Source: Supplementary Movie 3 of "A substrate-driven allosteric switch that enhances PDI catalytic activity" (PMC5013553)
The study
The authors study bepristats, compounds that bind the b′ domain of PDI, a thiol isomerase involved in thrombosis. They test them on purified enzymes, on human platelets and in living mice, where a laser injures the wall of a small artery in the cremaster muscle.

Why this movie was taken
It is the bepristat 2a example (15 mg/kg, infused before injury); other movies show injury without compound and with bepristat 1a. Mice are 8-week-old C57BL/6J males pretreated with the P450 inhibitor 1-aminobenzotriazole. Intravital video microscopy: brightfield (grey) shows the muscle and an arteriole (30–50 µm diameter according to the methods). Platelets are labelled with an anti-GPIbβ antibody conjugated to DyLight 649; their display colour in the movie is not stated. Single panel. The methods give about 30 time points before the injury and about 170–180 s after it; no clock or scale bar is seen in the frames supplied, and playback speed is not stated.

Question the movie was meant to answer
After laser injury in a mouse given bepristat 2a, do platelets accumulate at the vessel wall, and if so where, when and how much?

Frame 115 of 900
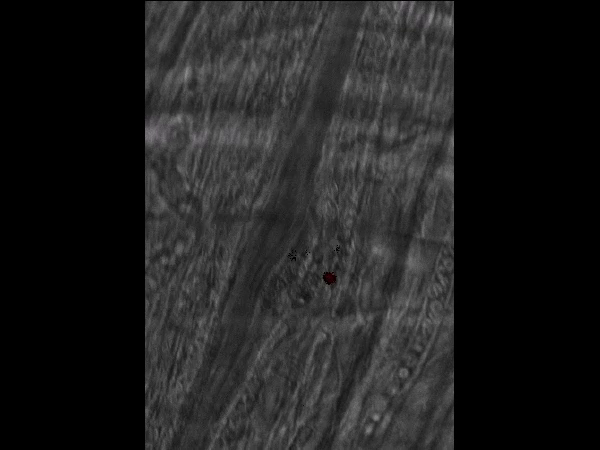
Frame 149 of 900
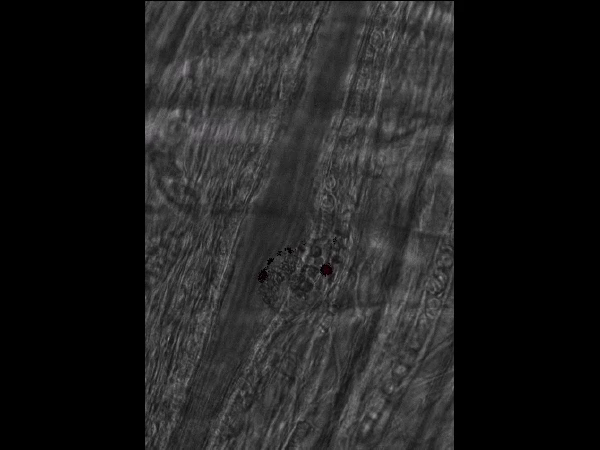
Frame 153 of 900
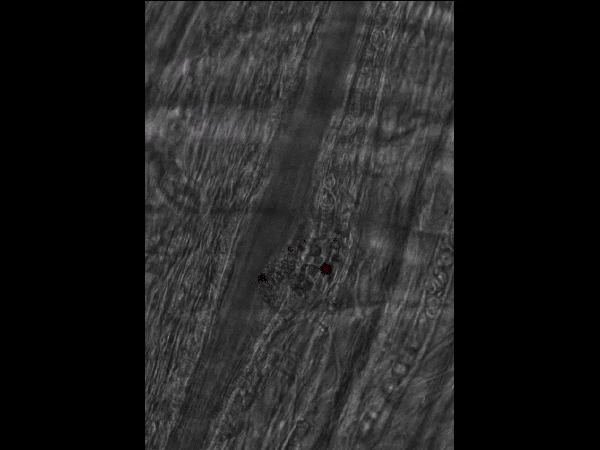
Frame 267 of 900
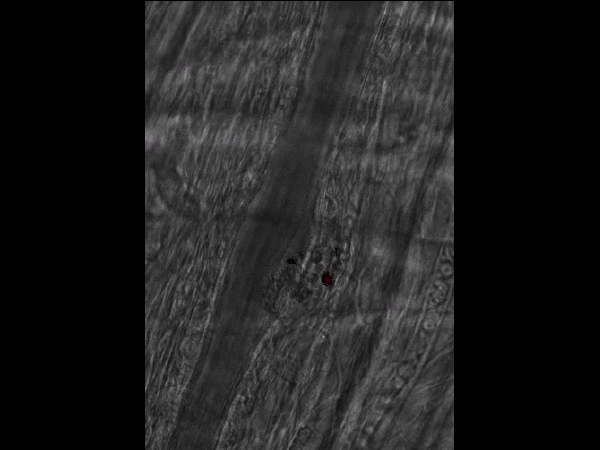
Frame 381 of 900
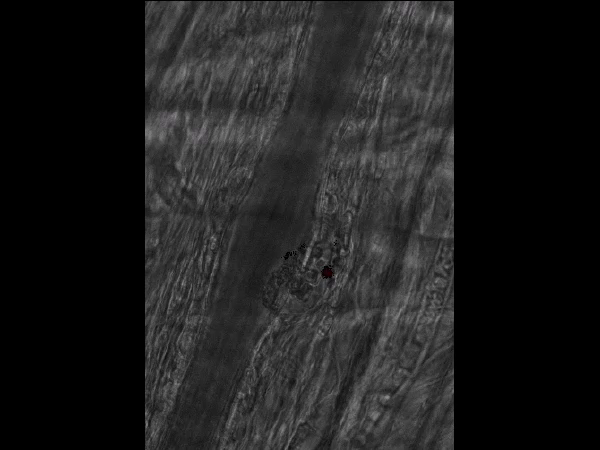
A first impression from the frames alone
The favoured capture site switches from the inferred downstream end to the upstream corner as the arteriole re-dilates. Frames show: the first large anti-GPIbβ cluster grows (77-103) at one end of the bulge with a tail pointing away from the wound, while the vessel is tightly constricted. After its loss that end does not rebuild a comparable mass. The main deposit appears at the opposite shoulder and corner (267-360, then 483-539), after the lumen has widened. Established: platelets can aggregate loosely in the decelerating flow behind a stenosis, and such aggregates are easily lost. Inference: the early mass may be a flow-driven, loosely tethered aggregate behind a temporary stenosis, whereas the later corner deposit depends more on local wall adhesion. If so, one movie contains two kinds of deposit, and only one may reflect PDI-dependent activation. Flow direction is inferred from tails.

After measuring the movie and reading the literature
Clot site moved along the wound, cause untested
In one drug-treated mouse artery (1 of 3 movies), platelets first piled up at the inferred downstream end of a laser wound and were lost within two kept video frames, and later platelets settled at the opposite corner; at the three main places measured the artery had not clearly widened when this began, and why the site changed is untested.

What cannot be tested here comes first. Blood velocity could not be measured (19, 20), no vehicle vessel in the movies constricts markedly, and nothing reports platelet activation. The cause of the site change is therefore open.

A laser wound in an arteriole of a bepristat 2a mouse gathers platelets first at one end and later at the other. This is seen in 1 of 3 movies. The first deposit sits at the lower end of the wound rim, reaches 338 overlay pixels at frame 101 and vanishes between frames 103 and 105, while a steady spot inside the wound stays (6, 17, 18). Some corner pixels exist already at frames 97-103; a clear corner deposit follows by 117-123. Two larger, unstable corner waves come near frames 541 and 661. The lower end does not rebuild a comparable mass, though it partly refills late. The tail and a shift along the rim point downward, supporting the upper corner as upstream.

Widening is a doubtful trigger. At the three main sections, widths are 22, 36 and 44 px at frame 101 and 24, 36 and 46 px at frame 121; widening at the wound begins around frames 230-300 (22). Against this, other sections change earlier at some thresholds, and a right-wall line moves outward from about frame 110 (37). The large waves also follow partial widening, but rise and fall on a plateau.

A transient flow disturbance is my leading reading, at about 40%. Individual blood-cell texture appears at frames 45-80 (21, 31), which I take as slowed flow. The deposit begins then and is lost after texture has fallen. But about three quarters of its growth comes after frame 79. In bepristat 1a, most growth precedes the texture peak and the deposit is lost while texture is still high (26, 31). A chance sequence of unstable deposits is nearly as likely, at about 35%.

Abrupt loss of an early deposit occurs in 2 of 2 bepristat movies and not in the single vehicle movie, too few to assign to drug or constriction. Bepristat 1a shows no later corner deposit (9, 26, 27). The vehicle clot persists, with some upstream extension (8, 26).

The passages and figure read in the source report reduced accumulation, not position; Fig 3a panels miss the early mass (11, 12, 38, 39). The nearest paper opened, PMC6763557 (32), already describes loosely held aggregates beyond a constriction; PMC3788741 (40) describes stagnation at both ends of an arteriolar thrombus. What remains is one example of an ordered site change, of modest interest.

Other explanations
(1) First reader: re-dilation drives the switch and the early mass is a loosely tethered post-stenotic aggregate (about 20%). For: the deposit lies beyond the narrowest measured section and is lost whole; the large waves follow partial widening; some sections and a right-wall line suggest earlier widening (37). Against: main widths nearly unchanged at 101-121 (22); both waves rise and fall on a width plateau; bepristat 1a widens with no corner deposit (26).
(2) Chance sequence of unstable deposits on one wound rim, no causal link to flow or calibre (about 35%). For: n=1; corner pixels already exist beside the early mass (6); the far half partly refills late (17); in the vehicle, upstream extension occurs without marked constriction (26). Against: each site dominates for a long run.
(3) Display threshold, bubble, focus or registration (about 5%). For: false spikes at the bubble and black frames; only above-threshold platelets are drawn; the bubble occupied the rim near s 22 until about frame 53. Against: the interior spot persists across frames 103-105 while the rim mass vanishes; the distal mass kept growing for some 50 frames after the bubble had gone (2, 6, 17).

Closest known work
Nearest, opened in passages: PMC6763557 (32), a review describing Nesbitt et al.: constriction-induced shear gradients favour discoid aggregates beyond a stenosis, loosely held at the surface; raised shear can destabilise thrombi. Same: distal-side aggregate and loss. Left as new: only the ordered change of site in one bepristat 2a vessel.
PMC3788741 (passages, 40): laser-injured mouse arterioles and simulation; stagnation zones upstream and downstream of a thrombus, so both ends are plausible capture sites. No temporal switch in the passages read.
PMC10771506 (passages, 33): laser-injured cremaster arterioles; embolisation as a discrete rapid volume change. No switch in the passages read.
Abstracts or openings only, not opened: PMC3806794 (23), PMC7753999 (25, 29), PMC5321760 (29).

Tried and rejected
Flow velocity by lumen-texture correlation: static texture dominated (19), then lags disagreed between windows (20). Along/across texture ratio: noisy (22). Lagged correlation of upstream and downstream rim area: no transfer lag in frames 441-829; early window only 20 points, not trusted (26). Lumen width at four thresholds and eight positions: absolute values unstable and some sections suggest earlier widening (37), so re-dilation is made less likely, not excluded. Flow recovery as a general cause of loss: contradicted by the bepristat 1a texture values (31). Frames 31-40 and about 837-839 excluded. Velocity scans, constricting vehicle vessels, vasodilator and activation reporters: not available.

